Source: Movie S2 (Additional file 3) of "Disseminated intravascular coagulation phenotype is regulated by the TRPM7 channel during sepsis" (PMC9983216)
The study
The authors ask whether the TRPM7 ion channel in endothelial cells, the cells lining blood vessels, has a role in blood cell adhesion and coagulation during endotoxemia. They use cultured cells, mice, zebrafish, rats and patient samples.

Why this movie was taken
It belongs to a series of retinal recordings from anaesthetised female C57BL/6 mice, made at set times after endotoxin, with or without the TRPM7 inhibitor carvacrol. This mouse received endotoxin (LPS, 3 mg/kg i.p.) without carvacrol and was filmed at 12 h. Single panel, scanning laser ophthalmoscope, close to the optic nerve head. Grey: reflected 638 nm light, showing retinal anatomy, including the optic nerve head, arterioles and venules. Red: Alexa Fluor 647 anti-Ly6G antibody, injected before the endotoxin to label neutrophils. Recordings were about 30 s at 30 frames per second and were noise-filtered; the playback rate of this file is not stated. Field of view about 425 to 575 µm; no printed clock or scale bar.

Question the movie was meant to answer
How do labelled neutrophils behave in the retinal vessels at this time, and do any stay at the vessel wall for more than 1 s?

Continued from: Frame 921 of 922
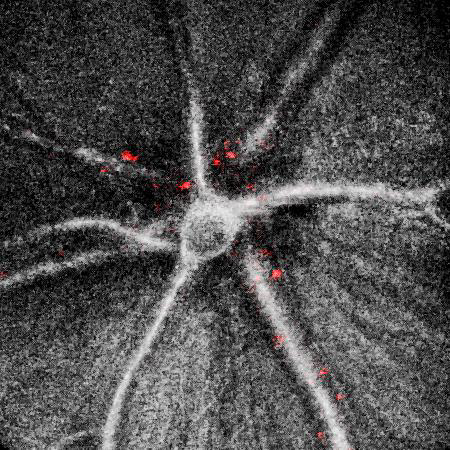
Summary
Twelve hours after LPS, neutrophils travel slowly along the venule walls while blood drains toward the optic disc. Known selectin and integrin adhesion probably brakes them, but neither is labelled. Times and speeds assume that 922 frames span 30 s and a field near 500 µm, so speeds carry about 15% scale uncertainty.

By about 4 s, labelled cells roll inward at roughly 11-16 µm/s in the lower-right venule, and some nearly stop. By 8-10 s their speeds range from near zero to about 17 µm/s in all four venules in view. New cells are repeatedly caught from fast flow: they appear at full brightness within about 0.1 s, sometimes after a streak or a spot upstream, and creep from then on. At about 10.5 s one creeping cell leaps about 28 µm down the upper-right venule and is caught again. Other cells fade at the disc, probably carried deeper, so the population turns over.

By about 16 s a fast cell queues behind a nearly arrested one in the lower-right venule. It reaches its leader at 20-21 s, apparently passes it, and is some 20 µm ahead by 27 s. Many holds proved temporary, but signal at one site beside the upper-right venule stays within a few micrometres from about 4 s to the end. The eye jerks five times, every 5-6.5 s; dimming at those moments reversed at the same sites, so it reflected focus or illumination, not detachment.

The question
Labelled neutrophils mostly roll slowly along venule walls with pauses, and many remain at the wall for more than 1 s: about two dozen could be followed that long. The movie answers this clearly. Untreated mouse retinas elsewhere showed no rolling leukocytes, and LPS brought rolling in veins only (PMC2569143).

Permanent arrest is answered only partly. The held site beside the upper-right venule's mouth and a faint cell in the upper-left venule are the best candidates, but many near-stationary cells moved again, and at the first site one cell could have replaced another.

The movie cannot show whether TRPM7 is involved. In the series, a recording at 3 h with the same vessel pattern shows label filling the vessels, with no wall-bound tracks in the two large venules examined. The 12 h carvacrol recording has far fewer lasting labelled spots, about 1 against 13 in each second, yet some cells still roll slowly there. These are single recordings, the carvacrol one from a retina with a different vessel pattern, and labelling may differ, so they agree with an effect of carvacrol without proving it.

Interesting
1. Unequal braking in one vessel. In the lower-right venule, one cell rolled at about 5-11 µm/s while its opposite moved at 2-3 µm/s (frames 405-841), and in the upper-left venule fast cells passed slow or nearly stationary ones. Local adhesion-molecule density, shear or cell activation could differ. Confidence in the contrast is high; the cause is unknown. Labelling E-selectin and ICAM-1 while mapping flow would test this.

2. Sudden capture and skipping. Cells went from fast flow to creeping within about 0.1 s (for example frames 43-45, 183-187 and 421-423), and one let go and was caught again downstream (321-329). A small number of bonds, failing and re-forming, could explain both. Confidence is fairly high for the abrupt changes and moderate that the skip is one cell. Faster scanning with selectin blockade would test it.

3. Queues without locking. A follower caught its leader and seems to have overtaken it (frames 423-841), and another cell overtook at the end. Queuing may therefore reflect a sticky stretch more than obstruction by the cell ahead. Confidence is moderate for passing and low for contact. Volumetric imaging, with PSGL-1 or L-selectin blockade, could separate these. Slowing near the disc, seen in the upper-left leader, may have the same cause, or come from cells turning into depth.

